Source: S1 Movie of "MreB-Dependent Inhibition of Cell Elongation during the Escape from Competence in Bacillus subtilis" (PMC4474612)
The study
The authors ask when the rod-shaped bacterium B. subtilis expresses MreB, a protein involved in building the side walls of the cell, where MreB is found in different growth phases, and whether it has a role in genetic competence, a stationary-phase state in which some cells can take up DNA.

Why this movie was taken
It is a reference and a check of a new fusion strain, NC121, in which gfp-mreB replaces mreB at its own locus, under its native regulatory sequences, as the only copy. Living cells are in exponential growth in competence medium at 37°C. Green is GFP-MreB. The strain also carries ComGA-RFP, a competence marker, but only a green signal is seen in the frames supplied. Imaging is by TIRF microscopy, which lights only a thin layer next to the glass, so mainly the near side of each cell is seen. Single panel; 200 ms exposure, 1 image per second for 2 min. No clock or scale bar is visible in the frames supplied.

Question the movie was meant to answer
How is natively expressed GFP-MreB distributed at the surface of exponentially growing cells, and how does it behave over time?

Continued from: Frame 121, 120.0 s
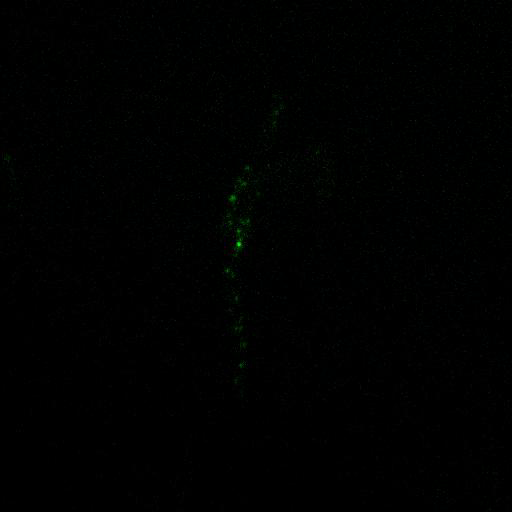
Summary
*B. subtilis* MreB forms short membrane-bound filaments. From other work, these associate with wall-synthesis enzymes and are driven around the cell as new peptidoglycan enters the side wall. Here GFP-MreB stays in discrete spots and short patches for the full 2 min, while the chained rods keep their shape and nearly their position. The pattern is largely redrawn within 7 s, mainly because many assemblies travel across the near side of the cell, in both directions and at nearly constant lengthwise position, from the first seconds onward. Neighbours pass in opposite directions at 8-12 s (lower rods), 26-31 s (upper chain) and 30-33 s (left rod). Others barely move: one in the lower rods stays in mid-strip from 30 s to about 55 s. Zigzags and lines form at 41, 54 and 68 s but soon break up. The narrow boundary below the mid-chain rod holds no patch throughout, as expected for a pole or septum, while patches on either side come and go. Signal falls along most of the chain by 120 s. The diffuse background rises for a minute and then falls too, so focus or illumination depth probably contributes as well as bleaching.

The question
Largely answered. Natively expressed GFP-MreB lies in separate assemblies along the rods, with no lasting helix resolved (0, 31, 49, 79 and 120 s), although TIRF shows only the near side and cannot resolve short filaments. Its main ordered movement is around the circumference. Of about 310 assemblies followed for at least 5 s, about 140 run steadily across the cell, 66 one way and 74 the other, with little lengthwise travel. Random appearance and loss would give only about a tenth as many, and opposite directions within one rod exclude drift and rolling. Most cross at about 55-80 nm/s if the pixel size is the 64 nm published for a similar set-up (PMC5467245); without a scale bar this is an estimate. Rod shape with circling patches suggests a working fusion; without wild-type cells or growth measurements, that is not proven.

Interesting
1. Some MreB assemblies hold still for 10-25 s while neighbours move. They may be paused between bouts of synthesis, or be excess filaments without active enzymes (PMC6355991). I am sure that speeds differ, less sure why. Single-molecule tracking, and imaging as a wall-synthesis inhibitor is added, could separate these.

2. Several tracks seem to turn back: the upper right rod at 17-30 s, the lower right rod at 51-66 s, and the mid-chain rod, which pauses until 107 s and then returns by 114 s. Opposed synthesis complexes on one filament could cause reversals (PMC11208587), although an earlier TIRF study found them very rare (PMC5467245), and one assembly may simply replace another. My confidence is moderate. Faster imaging with sparse labelling, or of cells standing upright, could follow identities.

3. MreB reoccupies some sites after loss, for example where the left rod meets the upper chain (44-55 s and again from 68 s). Certain wall regions may favour assembly, or assemblies may simply come round again; my confidence is low. Comparing reappearance rates with randomised positions in many cells, with a membrane or FtsZ marker to locate septa, would test it.

